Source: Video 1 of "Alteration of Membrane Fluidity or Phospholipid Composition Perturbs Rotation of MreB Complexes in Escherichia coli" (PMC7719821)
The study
The authors ask whether membrane phospholipid composition and membrane fluidity influence the behaviour of the Rod complex, the peptidoglycan-synthesising machinery containing the bacterial actin MreB and the membrane protein RodZ, in Escherichia coli.

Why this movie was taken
It belongs to a set of four movies in which MreB-mCherry and sfGFP-RodZ were imaged together in wild-type cells and in cells lacking anionic phospholipids. From the file order this is probably the wild-type strain (RU1184), but neither the file caption nor the frames state the genotype. Magenta most likely shows MreB-mCherry; the RodZ channel is not visible in the frames. Live log-phase cells lay on an M9 agarose pad. Single panel, fluorescence on black; no cell outline or scale bar in the frames seen. Images were taken every 10 s; the printed clock (min:s) runs from 00:00 to 02:00. Some frames are duplicates (26 frames, about 13 distinct).

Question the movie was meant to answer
How is the MreB signal distributed in the cell, and does its position change over time, and if so how?

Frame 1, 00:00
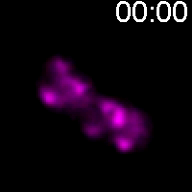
MreB in this *E. coli* is assembled into several separate patches, as expected of a cell building its side wall at many sites at once. MreB is a bacterial actin: with ATP it forms short, paired filaments that bind the inner face of the cytoplasmic membrane through an amphipathic helix. RodZ spans that membrane and links the filaments to the Rod complex enzymes, RodA and PBP2, which polymerise and crosslink new peptidoglycan. In other work, wall synthesis drives the complexes around the cell circumference at about 10–40 nm/s (PMC7089770); filament curvature probably orients them, but how far it also places them is disputed. The experiment asks whether phospholipid composition and fluidity affect this; this cell is probably the wild-type reference.

Here the MreB-mCherry signal marks six or seven foci of unequal brightness, several near the lateral edges. The brightest, elongated across part of the width, may be several unresolved filaments. Weaker signal between foci is probably unassembled or out-of-focus MreB. The dim zone near the middle is probably a division site: in the sfGFP-RodZ movie of this same cell, the body narrows there to roughly three quarters of its width. One frame cannot show motion; at 10 s intervals, circumferential movement should shift foci across the width.

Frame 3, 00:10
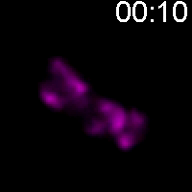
The MreB patches mostly hold their places over these 10 s, as expected if the filaments stay bound to the membrane, while a few may be creeping around the circumference. The brightest patch in the half nearer the lower pole spreads and shifts slightly across the width, while a weaker patch on the facing edge moves inward, toward it. These opposite shifts are hard to explain by drift of the whole cell. They cover roughly a tenth of the cell width, about 100 nm if the cell is 1 µm wide, so slow movement driven by wall synthesis would fit, but one step cannot establish it.

Near that pole, the earlier haze now resolves into a distinct patch, and in the other half a thin band joins two patches along one edge. Both could reflect MreB reorganising or a small focus change. All patches dim together, so bleaching or defocus is likelier than filament disassembly. The dim middle persists.

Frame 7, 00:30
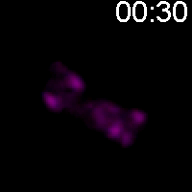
One MreB patch is now clearly travelling around the circumference. In the half nearer the lower pole, the bright elongated patch moves toward the lateral edge and compacts, covering roughly 0.2 of the cell width in 20 s, near 10 nm/s if the cell is 1 µm wide, a speed compatible with filaments carried by peptidoglycan synthesis. This strengthens the earlier hint.

Its weaker neighbour moves inward until 00:20, opposite to the compact patch, but by 00:30 its signal has merged with MreB already lying along the opposite edge, so a full crossing cannot be followed. RodZ in the same cell keeps a dimming focus where the weak patch began, so exchange between neighbouring groups is as likely as travel. A rolling cell could mimic part of this, although the patches flanking the lower pole stay near their edges.

In the other half, one patch shifts along its edge toward the pole, and RodZ shifts with it, so this is probably real movement. Dimming is no longer uniform: the edge band there fades, while one lower-pole patch holds up. Bleaching alone is therefore insufficient; filament turnover or movement out of view could contribute. The middle remains poor in MreB.

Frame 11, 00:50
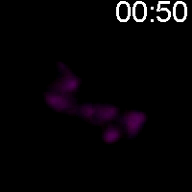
The compact MreB patch continues around the circumference in one direction, which suggests directed transport more than random wandering. In the half nearer the lower pole it goes on outward to its lateral edge, shifting about 0.2 of the cell width in 20 s, roughly 10 nm/s if the cell is 1 µm wide, still compatible with filaments carried by wall synthesis. RodZ begins to accumulate at the same edge, as expected if a whole Rod complex is arriving. The weaker signal now lies along the opposite edge, opening a gap between them.

There it separates into two groups. One slides into the narrow middle of the cell, and RodZ moves and brightens with it, so arrival is likelier than a focus change. In other work, MreB and RodZ both go to the division site, depending on FtsZ (PMC6946637), so recruitment there is possible.

At the lower pole, one of the two flanking patches moves or spreads inward, and the pair now blurs into one elongated patch; overlap is as likely as fusion. In the other half, both edge patches dim and edge slightly inward. Circumferential motion barely shows at the edge, so rolling remains possible. The cell-wide dimming is probably mostly bleaching.

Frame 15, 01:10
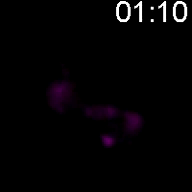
MreB in the half away from the lower pole is now redistributing around the circumference. Its two opposite edge patches spread toward each other by 01:00, and by 01:10 most of the signal lies in one broad patch between them. The patch on the same side of the cell as the compact patch probably accounts for most of this, shifting about 0.2 of the cell width in 20 s, near 10 nm/s if the cell is 1 µm wide. RodZ leaves the same edge and moves the same way, so an intact Rod complex in transit explains it better than fading of overlapping filaments. The facing patch, toward the dim middle, mainly loses signal, and RodZ fades there too; some of its MreB may also move inward.

In the lower half, the compact patch moves slightly farther outward, brightens and becomes the strongest, while RodZ rises with it. Arriving filaments or stacking along the line of sight at the edge could explain that. The two groups along the opposite edge stall, one of them in the constriction, so the middle is no longer free of MreB. The lower-pole patch loses its tail but barely moves across the width, which argues only weakly against rolling.

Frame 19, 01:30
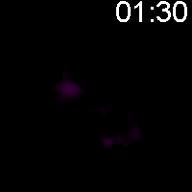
MreB away from the lower pole is still travelling around the circumference. The broad patch contracts and its centre crosses the midline toward the side opposite the compact patch, by about 0.2 of the cell width, near 10 nm/s if the cell is 1 µm wide. Uneven fading of overlapping filaments could shift a centre too, but RodZ in the same cell crosses with it, so transport of the Rod complex is the better reading. RodZ foci along the lateral edges stay in place meanwhile, which makes rolling of the whole cell unlikely.

At the lower pole, the patch first dims in place by 01:20; by 01:30 the signal lies farther round the pole, with a faint trace left behind and a weak link to the compact patch. RodZ keeps a strong focus where the patch was and gains signal farther round, so this looks more like MreB leaving one site as another fills than a single patch moving.

The compact patch stays at its edge but dims, while the MreB along the opposite edge and in the constriction nearly vanishes. The patch in the other half holds up better, so uniform bleaching cannot explain everything; turnover probably contributes.

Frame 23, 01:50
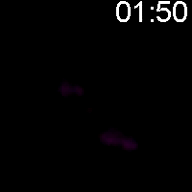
MreB at the lower pole completes a shift to the other side of the pole. The signal that lay partway round at 01:30 passes on, and by 01:50 a distinct patch stands beside the compact patch's edge, well away from the faint trace left behind. The direction is the same as in the last step, so the displacement lasts. RodZ brightens at this new site while its focus at the starting side persists in place, so assembly of a new complex explains the gain at least as well as one patch travelling.

In the half away from the lower pole, the patch first compacts, brightens and moves a little farther across the width by 01:40, then dims sharply, leaving two weak foci by 01:50. The gap opens about where the patch had been brightest. RodZ stays bright at the leading side, where one weak focus remains, so local loss of MreB fits better than a change of focus. Two overlapping groups separating remains possible.

The compact patch spreads slightly inward, perhaps by circumferential movement. Bleaching cannot produce the local gains, although it probably makes the remaining foci harder to follow. The middle still holds almost no MreB.

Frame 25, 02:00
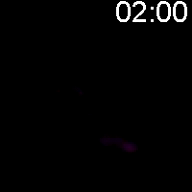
MreB away from the lower pole has almost disappeared from view in 10 s, while RodZ there stays nearly as bright and sharp. Defocus is therefore a poor explanation, and uniform bleaching cannot explain it either, because the lower-pole MreB patch holds its brightness and barely moves. Local loss of MreB from a site that keeps its RodZ fits best, but the foci were already close to the display's black level, so some MreB may remain unseen. The compact edge patch dims and loses its inward spread, leaving a thin weak link to the pole patch, so the circumferential movement I suggested at 01:50 is not supported.

Over the two minutes, MreB stays in discrete patches. The middle is mostly poor in signal, except for a small group in the constriction from about 00:50 to 01:20. The compact patch's outward shift and the crossing in the other half, both near 10 nm/s if the cell is 1 µm wide, are the best evidence for transport by wall synthesis. Edge RodZ foci stayed in place in the second minute, so rolling is unlikely then. The signal passing round the pole could be travel or turnover. One cell cannot show a dependence on lipids.

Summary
In *E. coli*, MreB filaments bind the inner membrane and, through RodZ, connect to the enzymes that build side-wall peptidoglycan. In other work, that synthesis pushes the complexes around the circumference at about 10–40 nm/s (PMC7089770). Here MreB-mCherry begins at 00:00 as about six or seven unequal patches in a cell that, in its companion RodZ movie, is constricted in the middle. From 00:10 to 01:10 one patch in the half nearer the lower pole crosses to its lateral edge, and a small group enters the constriction by 00:50. From 00:50 to 01:40 a patch in the other half crosses to the opposite side, with RodZ, also near 10 nm/s if the cell is 1 µm wide. From 01:20 to 01:50 lower-pole signal passes from one side of the pole to the other, by travel or turnover. Signal falls throughout, probably mostly by bleaching, with additional local loss of MreB near the end.

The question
MreB is distributed in discrete patches, several at the lateral edges and near the lower pole, with little in the middle except from about 00:50 to 01:20; this is best seen at 00:00 and 00:30. Patch positions do change, mainly across the width, consistent with circumferential transport in both halves. Matching RodZ movement, with other RodZ foci staying in place, makes focus change or rolling unlikely for the later crossing. The movie answers the question reasonably well for position, but bleaching, 10 s sampling and a single cell leave the mechanism open. Nothing here tests wall synthesis or phospholipids.

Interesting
First, MreB moves across the width to one side at the lower pole and to the other side in the opposite half (01:20–01:40). Independent groups on one face, or groups on opposite faces, could do this. I am confident of the crossing away from the lower pole, less so that the pole signal travels. TIRF of one face, with and without the PBP2 inhibitor mecillinam, would test this.

Second, MreB lies near the lower pole up to 02:00. In other work, anionic phospholipids help keep MreB away from poles (PMC6946637), so a truly polar patch would be surprising in wild type. It may instead lie just beside the cap; confidence is low. Membrane staining, a confirmed genotype and comparison with the lipid mutant would settle it.

Third, MreB nearly vanishes from the half away from the lower pole by 02:00, while RodZ stays there. MreB may leave before RodZ, or the faint mCherry may simply drop below the display's black level; confidence is low. FRAP of both proteins, with and without the MreB inhibitor A22, could separate these.

